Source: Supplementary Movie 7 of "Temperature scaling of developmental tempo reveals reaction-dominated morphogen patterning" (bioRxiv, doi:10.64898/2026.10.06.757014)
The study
The authors raise embryos of the Japanese rice fish medaka (Oryzias latipes) at different temperatures and measure developmental speed, germ-layer proportions, and the clearance, diffusion and distribution of the Nodal ligands and their inhibitor Lefty during blastula and gastrula stages.

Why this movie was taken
To follow a Nodal ligand at its natural expression level, rather than from injected mRNA. The embryo is from a knock-in line with superfolder GFP inserted in the endogenous squint locus, between the pro-domain and mature domain. Green is endogenous Squint-sfGFP; magenta is H2A-mCherry, a nuclear label (50 ng/µl mRNA injected at the one-cell stage). Single panel, light-sheet time-lapse, dorsal view, 28°C. The legend gives one image every 2 min for 12 h, played at 25 frames/s; no clock is printed, and the exact starting stage is not stated for this movie. Scale bar 50 µm.

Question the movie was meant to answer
When and where does the Squint-sfGFP signal appear in the embryo, what form does it take, and how does it change over time?

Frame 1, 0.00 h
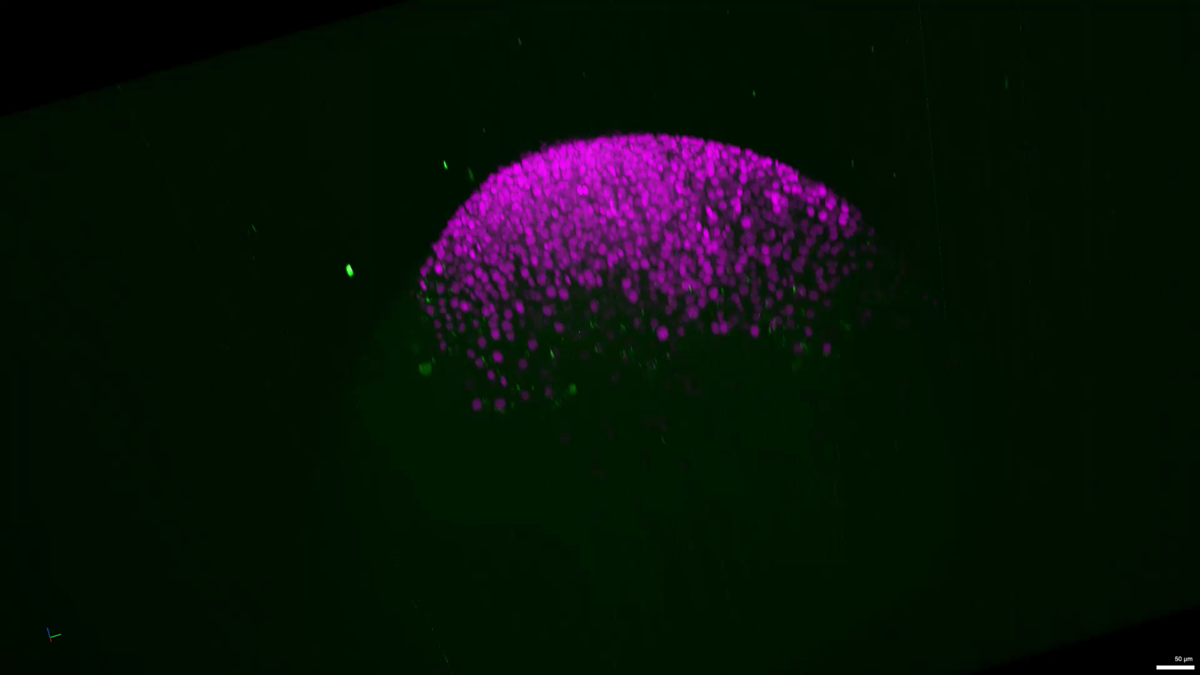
The medaka blastoderm sits as a cap of cells on a single large yolk cell, with a thin enveloping layer outside, deep cells beneath it, and a yolk syncytial layer whose nuclei share cytoplasm at the cap's edge. Squint is a Nodal ligand, made as a precursor, cleaved and secreted. In fish generally, Nodal from the margin acts through activin-type receptors, an EGF-CFC co-receptor and Smad2 to induce mesendoderm, while Lefty, itself induced by Nodal, limits its range. Because sfGFP lies between pro-domain and mature domain, the signal reports ligand at its native dose, as uncleaved precursor or as mature protein, inside or outside cells.

The embryo is probably at late blastula or the very start of gastrulation: hundreds of H2A-mCherry nuclei crowd the cap, the yolk below is largely uncovered, and no embryonic axis has condensed. Nuclei thin out toward the margin, and the sparse, dim ones beyond it may belong to the yolk syncytial layer. Squint-sfGFP forms no clear domain yet. A few faint specks lie at the margin, where early ligand would be expected, but similar specks outside the embryo mean that some could be autofluorescence or debris. Persistence and increase at the margin would support real ligand.

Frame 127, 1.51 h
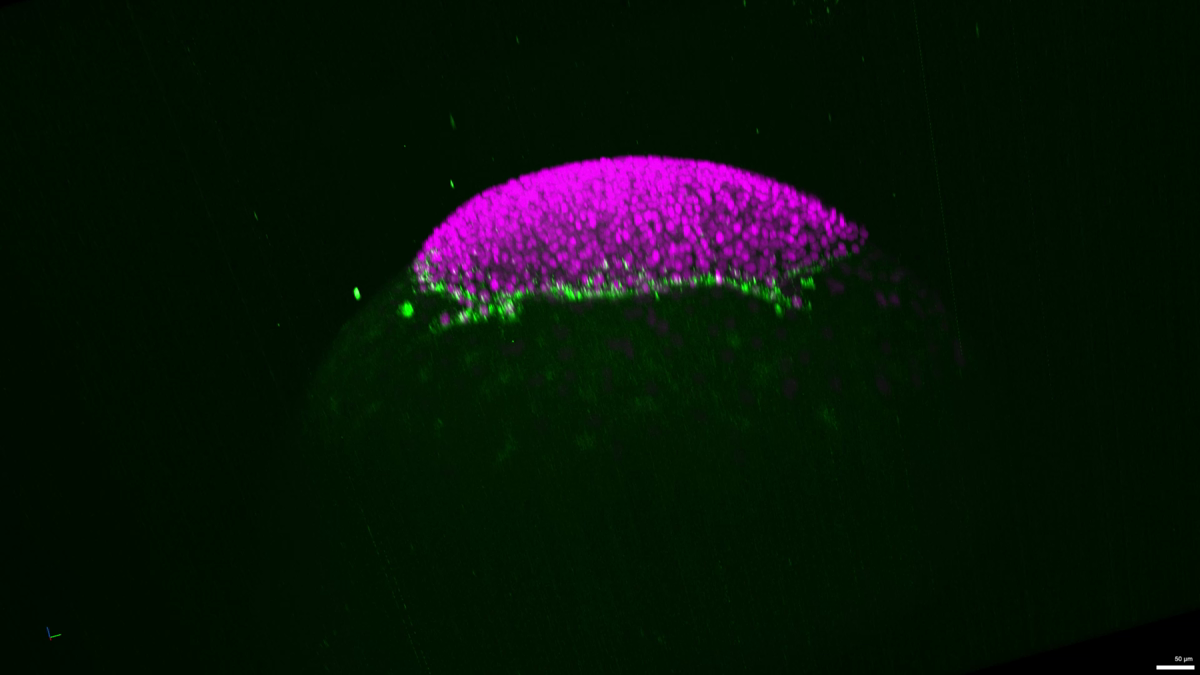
Cells along the blastoderm margin are accumulating Squint, which marks this edge as the likely source of Nodal. Sparse puncta by 0.25 h become a dotted row by 0.5 h, and by 1.5 h a bright, nearly continuous band. This steady rise at the margin, while the rest of the cap stays mostly dark, supports some of the first marginal specks being real ligand. Squint-sfGFP is granular, with scattered puncta a few cell rows animalward. They could be ligand in secretory compartments, in endosomes of receiving cells or in extracellular clusters, so they do not by themselves prove spread from the edge. Near one flank, a short tongue of nucleated marginal cells projects vegetally from the start, and Squint gathers around its nuclei too.

Meanwhile the loose marginal cells close into a dense rim, as expected from continued division and tighter packing. The edge also shifts animalward, but dim nuclei on the yolk, probably syncytial, shift by a similar amount, roughly 40 µm from 0.7 h. Much of the cap's apparent flattening is therefore probably the embryo rolling in view, or a pull on the whole surface, rather than blastoderm retracting over the yolk. Neither explains the new signal. The faint haze around the yolk nuclei could be ligand or autofluorescence.

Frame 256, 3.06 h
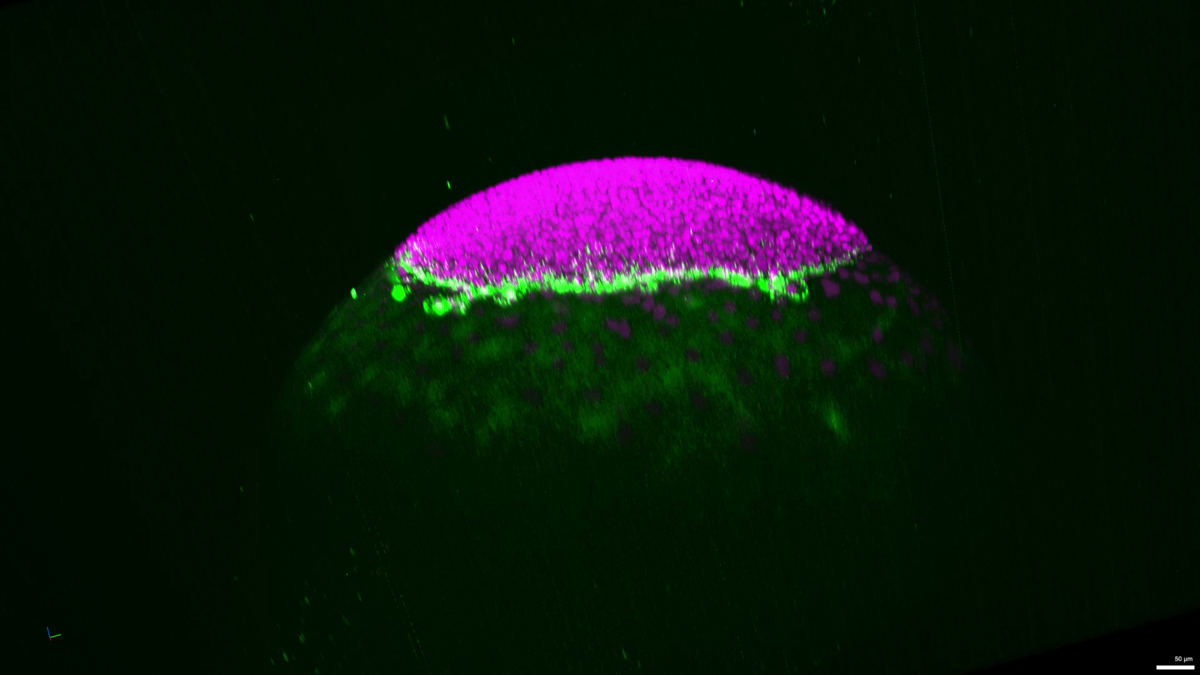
The margin keeps loading up with Squint while the cap barely moves, so ligand builds up ahead of any obvious epiboly. The granular band fills in steadily, becoming a thick, continuous line by about 2.5 h and brightening further by 3.1 h, which suggests production outpaces clearance here. Puncta just animalward grow more numerous but stay within a few cell rows, and the rest of the cap shows little signal. This fits a short-range ligand pool, though receiving cells could also be making Squint themselves, since Nodal induces its own genes in other fish.

H2A-mCherry nuclei in the cap become smaller and more crowded, consistent with continued division. The yolk syncytial nuclei also become clearer, probably as they accumulate reporter. Around them the diffuse, patchy haze strengthens severalfold, ends near the outermost syncytial nuclei, and leaves the nuclei themselves dark. A signal in the shared syncytial cytoplasm would look like this, and its patches need not follow single nuclei. Syncytial Squint is plausible, since zebrafish syncytium expresses the same Nodal ligand [PMC2873407], but without an untagged control the source remains unsettled.

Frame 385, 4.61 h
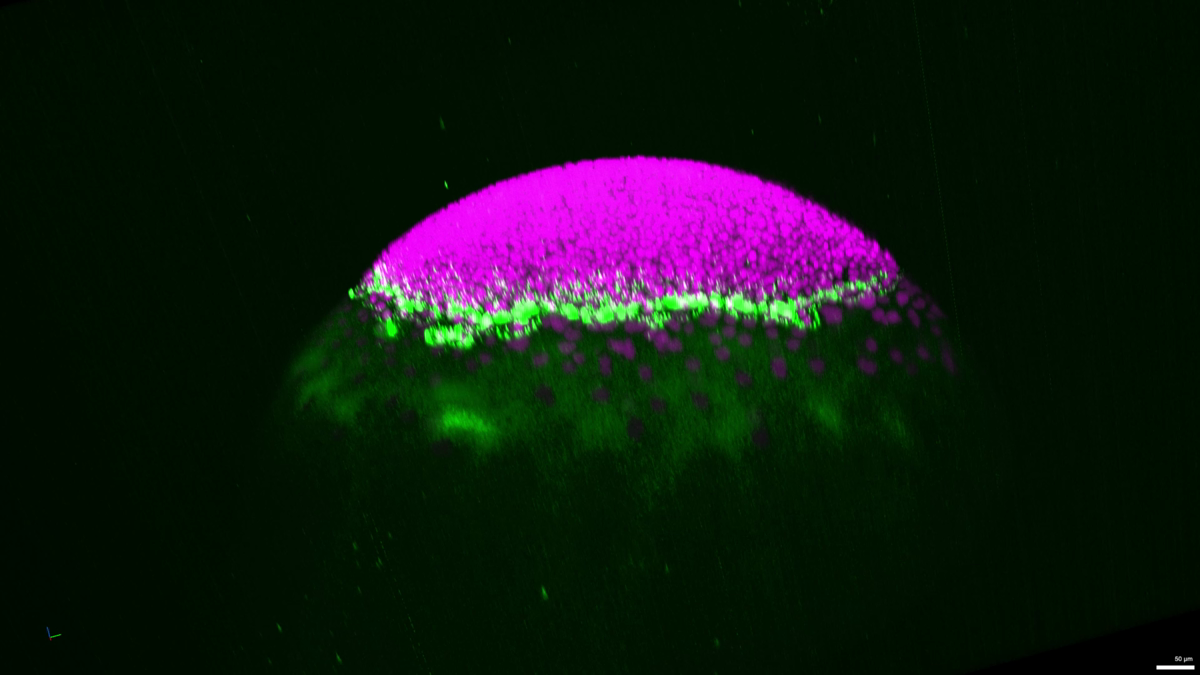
The blastoderm has begun to spread over the yolk: the cap widens by roughly 80 µm and its margin creeps about 40 µm vegetalward, most clearly after about 3.8 h. This looks like early epiboly, in which fish blastoderms generally thin by cell intercalation while the yolk syncytial layer helps draw the edge along. The syncytial nuclei move vegetally too, by about 30 µm, and the Squint-rich margin travels with the edge, so the source moves as the cap expands.

Marginal Squint is still accumulating, but its densest parts stop brightening at about 4.3 h, at or near the display ceiling. Squint-sfGFP in the band changes from a smooth line to coarse, rounded, roughly cell-sized bodies, suggesting that individual edge cells hold large amounts of ligand, probably partly as precursor in the secretory pathway. The bodies just ahead of the edge are the tongue of marginal cells seen since the start, now heavily loaded. If this side is dorsal they could resemble zebrafish forerunner cells, but that is a guess. Animalward puncta grow denser, still within several cell rows.

Over the yolk, the haze brightens until about 4 h and its outer limit creeps vegetally with the syncytial nuclei; one patch at that limit becomes much brighter from about 4.1 h. This shared movement favours a syncytial source over static yolk autofluorescence, but does not identify it as Squint.

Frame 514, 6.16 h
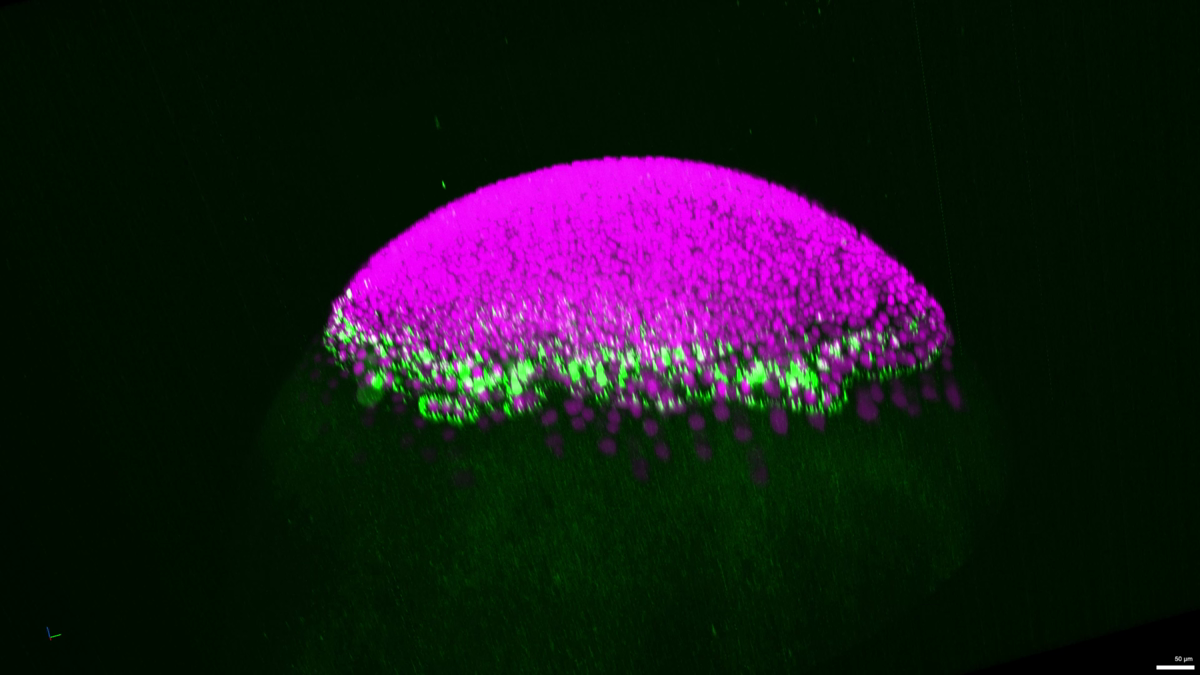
Marginal Squint passes its maximum as epiboly accelerates. Total signal peaks at about 5 h and has fallen by some 15% by 6.2 h, so clearance is probably beginning to overtake production, although spreading and hiding of deeper cells could contribute. The cap widens by about 110 µm and its edge advances about 90 µm. The syncytial nuclei travel almost as far, about 80 µm, which fits coupling of the syncytium to the blastoderm edge, as known in other fish; the edge gains on them only slowly.

The compact band loosens, becoming broken clusters from about 5.4 h, and the domain spreads into several cell rows. By 6.2 h the strongest Squint-sfGFP lies behind a fringe of nucleated cells outlined by puncta, so the brightest cells no longer form the leading edge. Perhaps deep cells lag behind an advancing enveloping layer, or have begun to internalise; this surface view cannot distinguish them. The ligand-rich tongue now reads as several nuclei ringed by puncta, continuous with that fringe. Animalward, the punctate zone deepens, but tissue spreading could stretch it without ligand travelling farther.

The yolk haze does not simply fade. From about 5 h it streams vegetally in streaks beyond the syncytial nuclei, and by 6.2 h it is a faint, even glow over much of the yolk. That looks like material dispersing through the thin yolk cytoplasm, perhaps as the surface is drawn vegetally, though its identity remains unproven.

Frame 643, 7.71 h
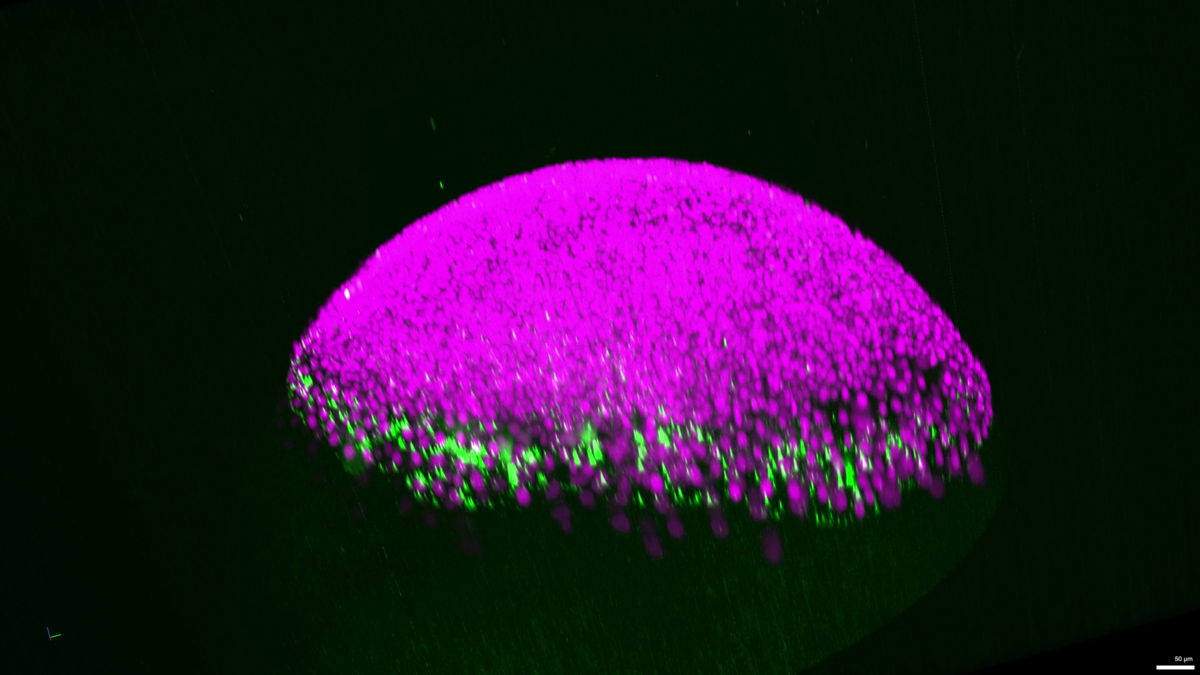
Epiboly now carries the whole edge over the yolk: the cap widens by another 110 µm or so, its margin advances by roughly 110 µm, and the yolk syncytial nuclei ahead of it move about 100 µm. Their nearly equal movement supports the coupling noted earlier. Marginal nuclei space out, and some larger ones among them may be syncytial nuclei the edge has overrun.

The Squint domain breaks up as it travels, and total signal falls by about a third. Its clusters shrink into separate clumps and short streaks between nuclei, while the animalward puncta thin out, especially after about 7.2 h, though the strengthening nuclear label can hide weak ligand there. Spreading tissue would dilute the ligand, but dimming in individual clumps suggests that production no longer keeps pace with clearance. Some clumps also grade into a soft, blurred glow on their animal side, which would fit ligand lying deeper, for example in internalising cells, although the movie does not show cells moving inward.

The ligand-outlined tongue of cells at the leading edge opens from a ring into scattered puncta and is absorbed into the margin, so it behaves like ordinary marginal tissue, and a lasting forerunner-like cluster looks less likely. The glow over the yolk fades further.

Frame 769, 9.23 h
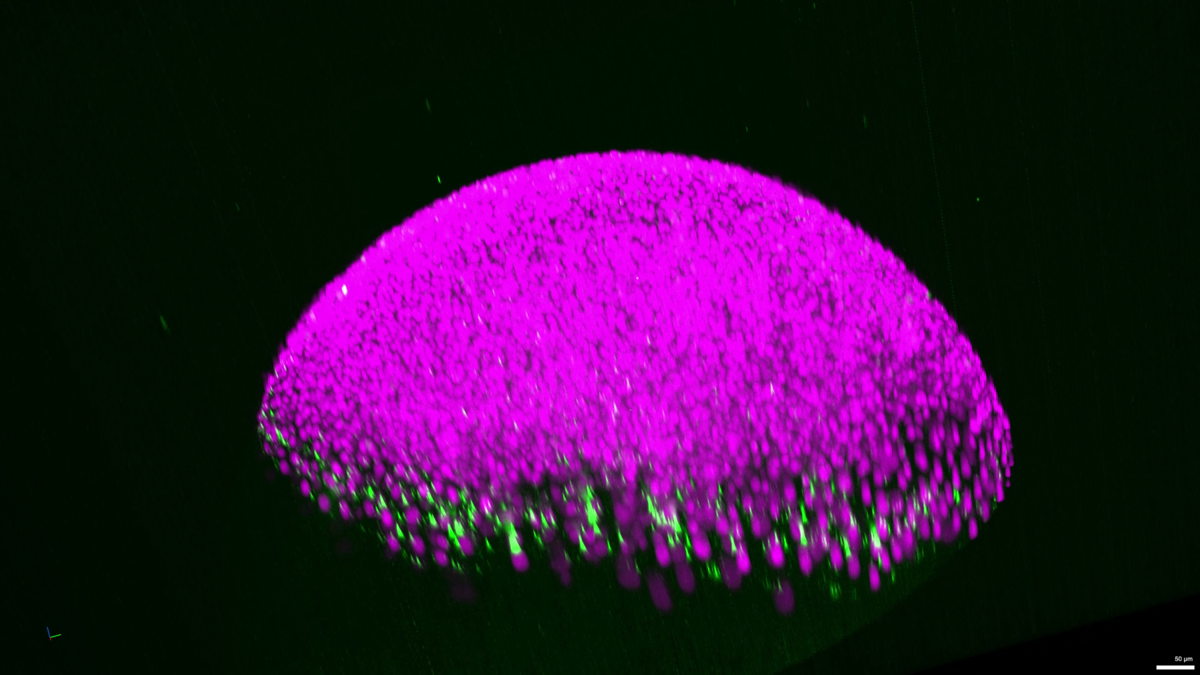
Epiboly continues toward the widest part of the yolk. The cap widens by about 70 µm and its edge advances by roughly 85 µm in this view. Both are less than in the previous interval, but an edge curving around the yolk would appear to slow even at a constant pace. The syncytial nuclei ahead move about 60 µm, and those farthest ahead move least, about 50 µm. Curvature would foreshorten the vegetal-most nuclei most strongly, so this does not show that coupling is lost.

The marginal Squint domain thins steadily, with total signal falling by about 40%. Broad clumps shrink into narrow, separate pieces, and animalward puncta become sparse. A few bright clumps nevertheless persist and travel with neighbouring nuclei, so clearance is probably outpacing production unevenly, perhaps because some cells still make or retain ligand. Their streaked shape need not be biological, since nuclei are stretched the same way optically.

Most remaining Squint lies among sparse, larger nuclei vegetal to the dense cell sheet. The dense sheet is probably deep cells trailing the enveloping layer and syncytium, so the clumps occupy the gap between. Their carriers could be those two layers, scattered deep cells at the front, or internalised cells beneath. No embryonic axis is evident yet.

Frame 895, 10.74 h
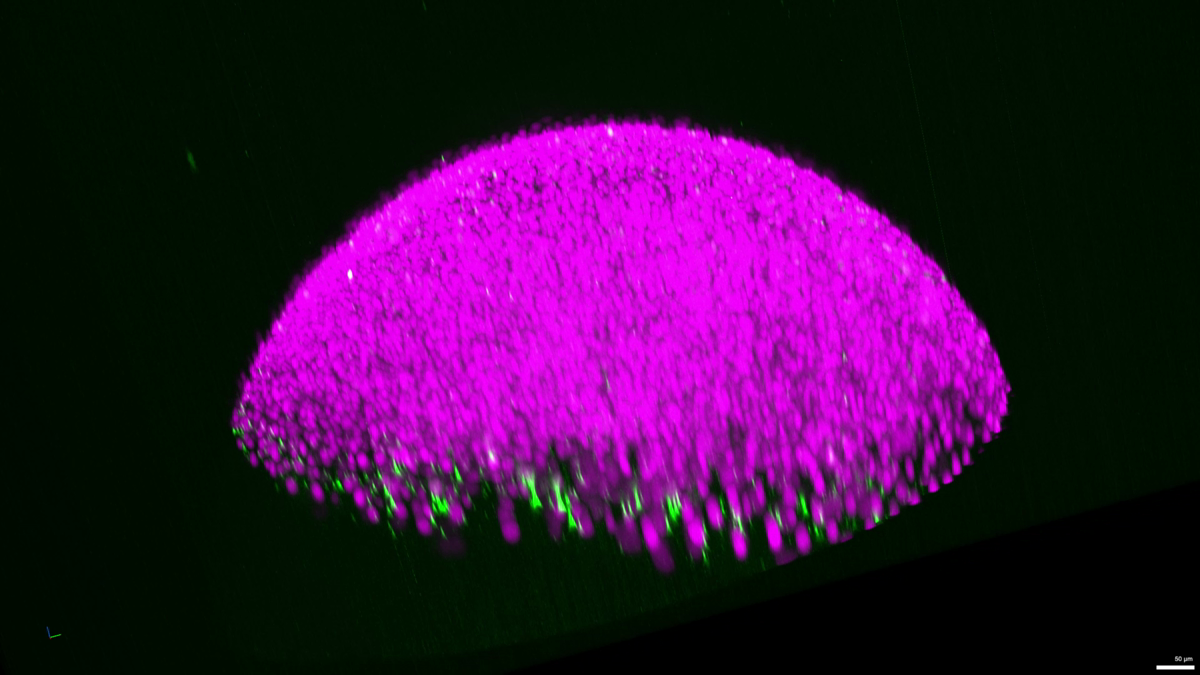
Squint-sfGFP continues to decline and is now confined to a few strong clumps among the marginal nuclei, while the cap shows only isolated specks. Clumps toward one flank dwindle through 10.2 h, but several near the middle of the visible margin stay bright to 10.7 h. Clearance probably still exceeds production overall, with local synthesis or slow turnover sustaining these clumps. Their persistence could mark dorsal margin, but a single view cannot establish that. The opposite flank also nears the boundary of the imaged volume, so some of its loss may not be biological.

Epiboly is hard to measure here: the cap widens by only about 30 µm, and both pole and margin shift in the animal direction. Whole-embryo movement or tilt explains that better than a retreating blastoderm.

On that flank the dense cell sheet lies closer to the leading edge, perhaps because deep cells are catching up, though tilt could foreshorten the gap. No condensed axis is distinguishable.

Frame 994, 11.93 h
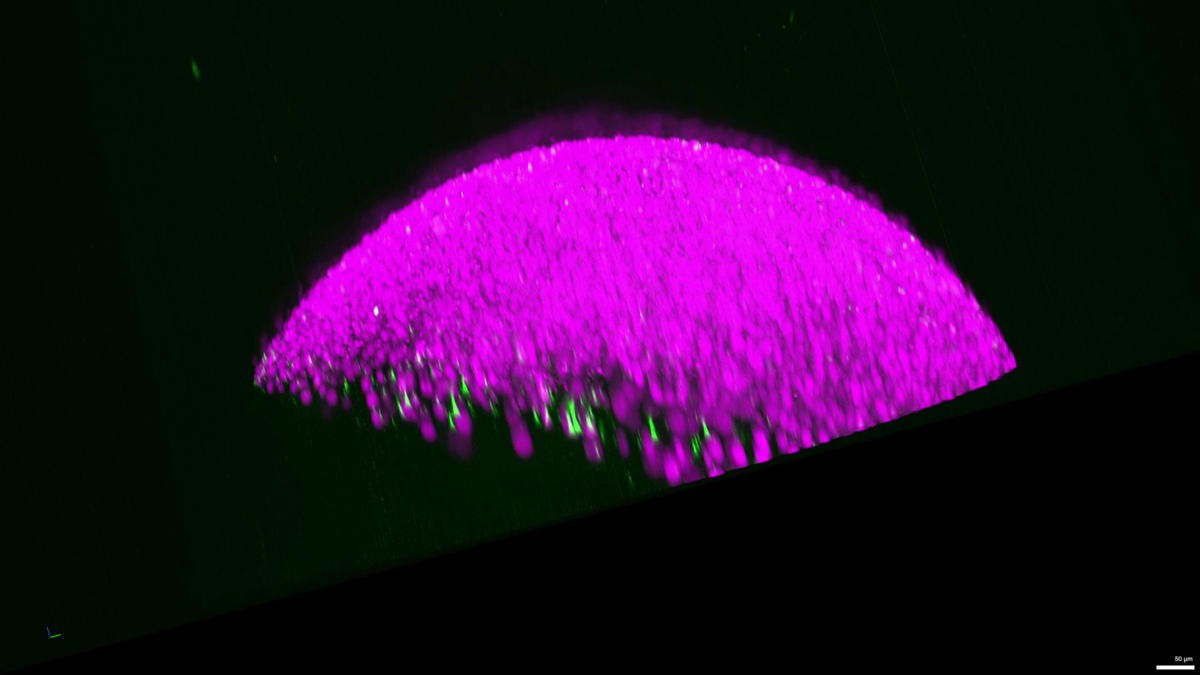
Squint persists at the blastoderm margin but keeps declining, remaining as sparse clumps among the large marginal nuclei. Two strong neighbouring clumps are still distinct at 10.7 h. One then dims, while the other stays visible but is narrower by 11.9 h. Smaller clumps toward the near flank also thin out. This fits slow net clearance with patchy synthesis or retention. Loss on the other flank is not informative, because the volume boundary now cuts off that margin.

The blastoderm's apparent shortening is not evidence of reversed epiboly. A persistent speck on the cap shifts vegetalward while the margin shifts animalward, so simple drift, as suggested earlier, is not enough. The margin may be curving out of view around the yolk, with tilt and clipping adding to the effect, so the narrower gap between dense sheet and edge does not show that deep cells caught up. That speck is bright in both channels and nearly constant, so it is probably a dying cell or debris, not ligand. No axis is distinguishable.

